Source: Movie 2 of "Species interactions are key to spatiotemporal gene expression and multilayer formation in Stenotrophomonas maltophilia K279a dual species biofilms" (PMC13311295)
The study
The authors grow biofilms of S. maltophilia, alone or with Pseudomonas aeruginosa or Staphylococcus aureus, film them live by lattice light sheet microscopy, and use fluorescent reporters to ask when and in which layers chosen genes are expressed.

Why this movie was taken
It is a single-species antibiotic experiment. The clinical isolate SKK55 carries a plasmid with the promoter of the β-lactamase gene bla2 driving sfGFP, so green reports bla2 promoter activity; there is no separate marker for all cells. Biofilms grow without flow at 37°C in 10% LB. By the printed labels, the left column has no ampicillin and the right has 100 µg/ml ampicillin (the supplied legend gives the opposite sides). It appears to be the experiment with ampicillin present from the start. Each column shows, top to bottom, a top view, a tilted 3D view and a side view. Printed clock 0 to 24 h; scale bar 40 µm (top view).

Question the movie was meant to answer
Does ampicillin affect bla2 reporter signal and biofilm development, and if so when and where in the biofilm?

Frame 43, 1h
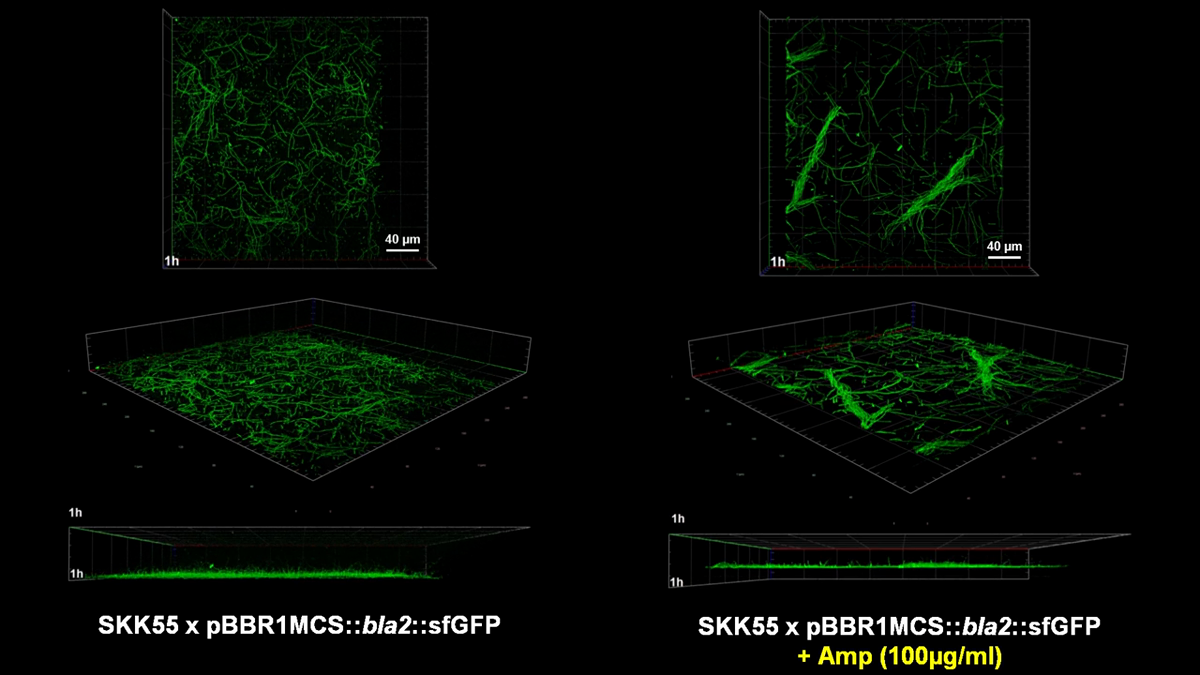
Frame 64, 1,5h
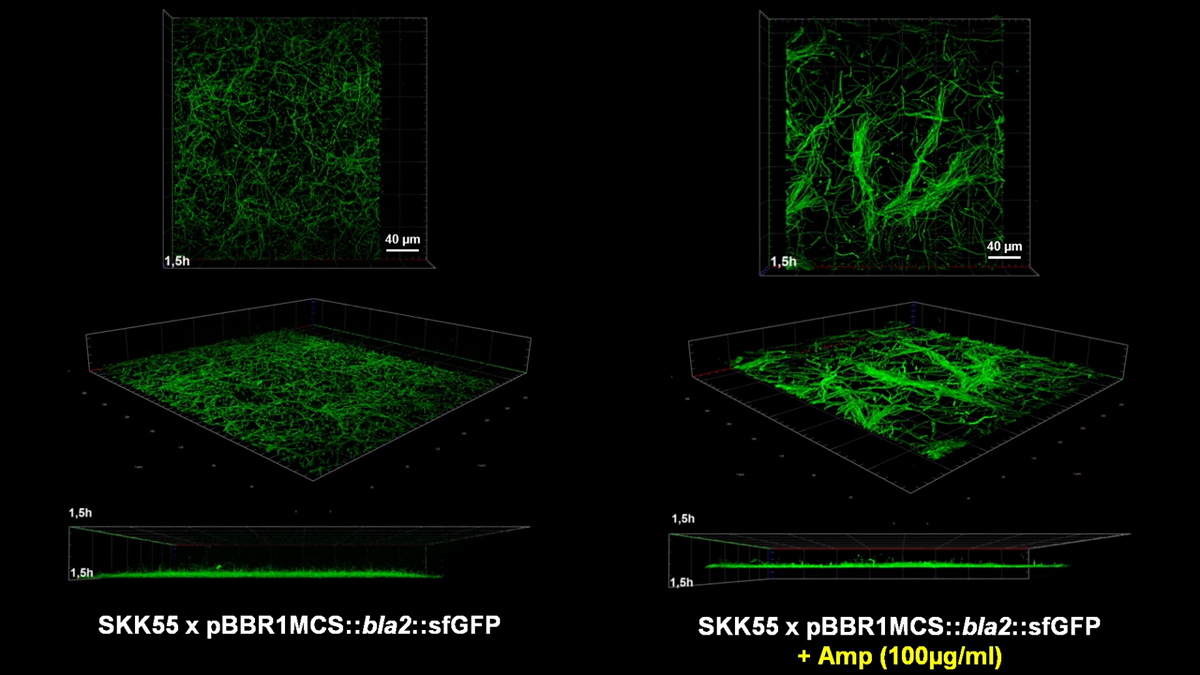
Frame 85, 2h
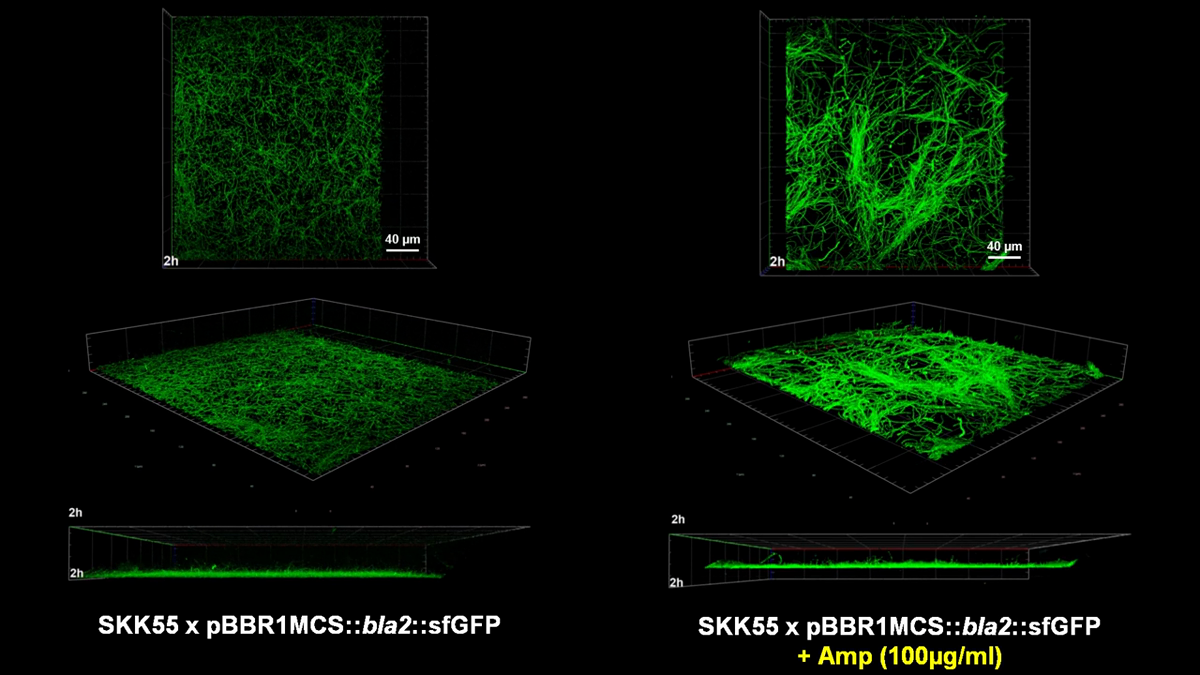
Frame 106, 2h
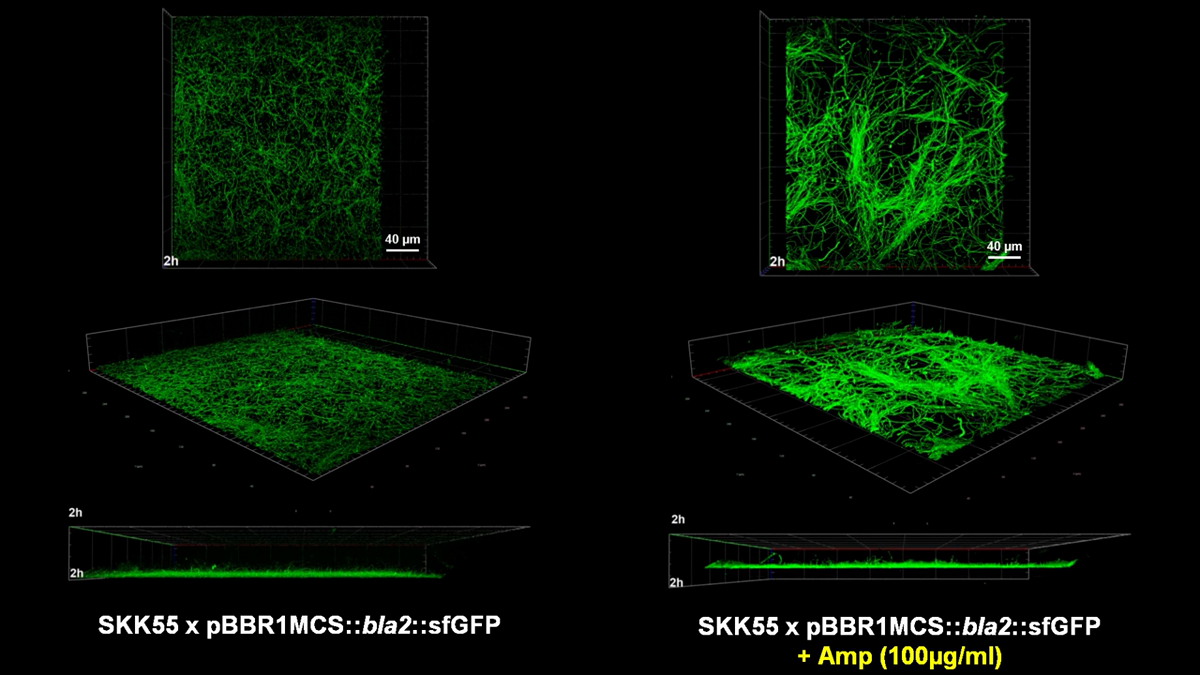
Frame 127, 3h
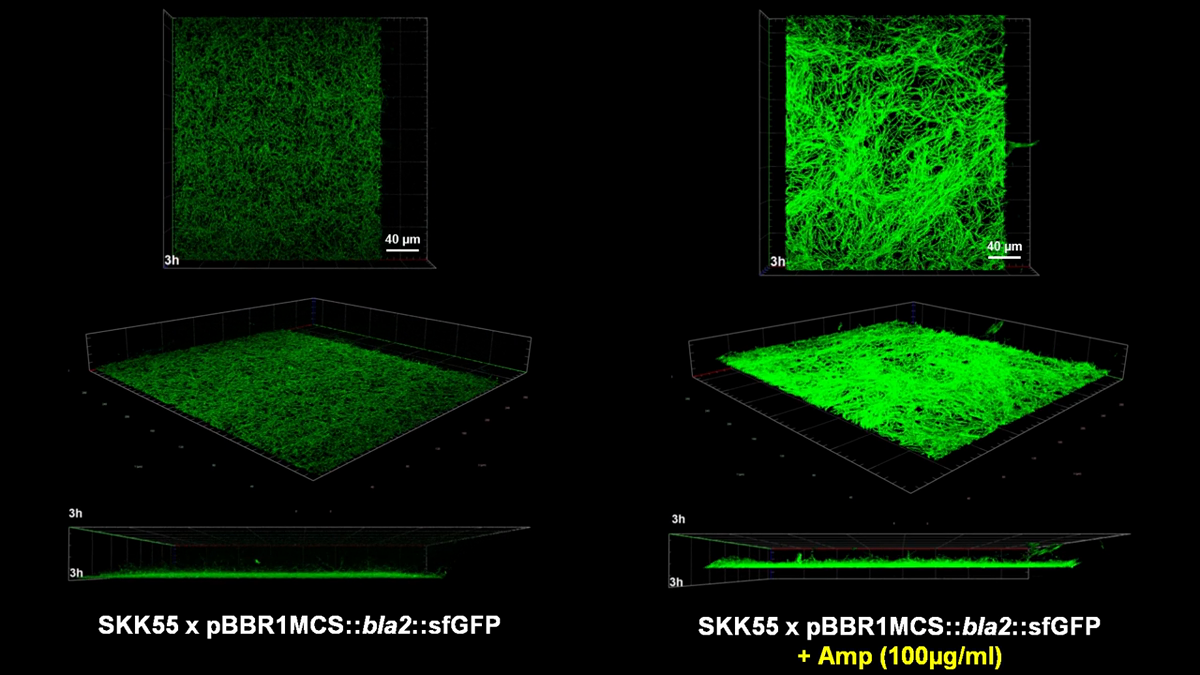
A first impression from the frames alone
Transient ~140 µm bundles of parallel threads form and dissolve early under ampicillin. Seen: at 0.5 h the treated surface has only scattered threads. By 1 h two thick, sharply bounded bundles of near-parallel threads lie on it, and by 1.5 h bundles lie where there were few threads before. They splay into fans at 1.5-2 h, merge at 2.5-3 h and are largely untraceable at 3.5 h. The untreated mesh has no comparable bundles. Inference: growth in place cannot build them in half an hour, so preformed rafts probably land, or flexible threads zip together sideways. Weak, reversible lateral cohesion would explain the later splaying. Drug-altered walls or failed cell separation could cause the cohesion, but there is one field per condition, so chance settling remains possible.

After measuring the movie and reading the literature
Large thread bundles appear early under ampicillin
In the only field treated with ampicillin from the start, tight bundles of bacterial threads over 100 µm long turn up within single half-hour steps and the first two fray where they lie; they did not grow there, but whether they settled from the fluid and whether the drug matters are untested.

What could not be tested comes first: there is 1 field treated with ampicillin from the start and 1 untreated SKK55 field in the movies, since the first day of Movie 3 is the same recording as the untreated side here. Nothing below shows that the drug causes anything.

In the treated field, scattered threads at 0.5 h are joined at 1 h by two tight bundles, 165 x 23 and 133 x 26 µm, and at 1.5 h by about two more. Each step is one 30 min interval. Dense, aligned area reaches 3.9% at 1 h and 9.4% at 1.5 h, against at most 1.6% untreated; the excess holds in six settings, though looser settings raise the untreated figure to 4.3%. Loose parallel groups also occur without drug.

The bundles did not grow in place. The pair at 1 h holds 1.6-2.7 times all the thread in the field at 0.5 h. The central footprint gains about 9-15-fold from 1 to 1.5 h while free thread does not fall, and single threads brighten only about 1.2x against 13x for the footprint, so a dark bundle lighting up is unlikely. One test went against me: the treated field does not register between 0.5 and 1 h, while the untreated field does. The stage may have jumped, or threads reshuffled. Arrival therefore rests mainly on the pair at 1.5 h, whose step registers near zero, weakly.

Both bundles seen at 1 h then fray in place: the right one widens from 15 to 28 to 32 µm, and the left one splits along its middle while its ends stay. I had first written that the left bundle left; that was wrong. Whether bundles finally dissolve or are buried is unknown.

Arrival of ready-made bundles from outside the imaged patch fits best (about 0.6). Settling, cohesion and any drug effect are inference.

The paper does not report it: Fig. 4 averages the lateral plane, and neither text nor legends mention threads. The nearest paper, PMC4667094, shows K279a forming more long chains in ampicillin. Side-by-side stacking is known in P. aeruginosa with polymers (PMC8406328), and seeding by aggregates is known (PMC4807362). What is left as new is one field of long thread bundles that turn up and fray. It deserves replicate wells with a constitutive marker and imaging of the fluid before any claim.

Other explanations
1. Chance inoculum clumps in one treated well (about 0.5 for the treated/untreated difference). For: n=1 each; loose groups without drug. Against: new bundles in two separate steps.
2. Stage or field jump between 0.5 and 1 h (about 0.25 for the 1 h pair). For: that step fails to register in the treated field only; the 0 to 0.5 h treated step also fails. Against: unstuck threads would give the same; cannot explain the 1.5 h pair, whose step registers near zero.
3. Surface threads zip together in place (about 0.15). For: loose group at 0.5 h; threads can join from outside the field. Against: bundles hold more thread than the whole field held, and free thread rose.
4. Reporter switching on in dark bundles already present (about 0.1). For: no all-cell marker. Against: isolated-thread brightness rose about 1.2x per step at equal threshold (107 to 125; 125 to 148), while the new footprint rose from 8.8 to 114, about 13x. My earlier argument from a vanished bundle is withdrawn.
5. Growth in place (about 0.02): a 9-15-fold gain in 30 min is beyond bacterial growth.
6. Flow rolling threads into strings: possible; threads outside have no common direction at 1 h (order 0.04).
7. Rendering artefact: rejected; unsaturated at 1-2 h, in three views, right bundle kept at the next step.

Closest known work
PMC4667094 (opened, passages), nearest: overlapping group, S. maltophilia K279a forms long chains more often in ampicillin, in exponential phase. Same: species, drug, long threads. Differs: strain; no side-by-side bundles, no arrival or fraying. Our untreated field also has long threads.
PMC7688217 (opened, passages): 2 of 40 clinical isolates filamentous at 72 h, SKK55 'rough'. No early bundles, no drug.
PMC8406328 (opened, passages): P. aeruginosa stacks side by side in mucin and eDNA. Same: lateral alignment. Differs: species, added polymer, short cells.
PMC10382557 (opened, passages): overnight P. aeruginosa cultures contain eDNA/Psl aggregates. PMC4807362 (opened, passages): preformed aggregates seed biofilms. Neither has thread bundles.
PMC9243289 (opening of abstract only): depletion aggregates disperse when polymer falls.
Left as new: one field in which thread bundles over 100 µm long turn up and fray within hours.

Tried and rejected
Left bundle leaving its place (my first reading of the overlay): rejected, it frays in place. Saturation and rendering: rejected. Field shift: excluded only weakly for 1 to 1.5 h, not excluded for 0.5 to 1 h; an earlier narrow search also gave a weak match there (0.118). Common thread direction as a sign of flow: none outside bundles at 1 h. mmc10 as an independent control: same recording (a first match with the wrong scale failed). Tight long bundles in K279a alone or with partners: none seen, only small clusters and curled threads; by eye, not with the same measurement. Left-bundle mean profile did not widen (10 to 9 µm); the fraying there shows only section by section. Literature searches on bacterial cables and β-lactam bundling found no match.

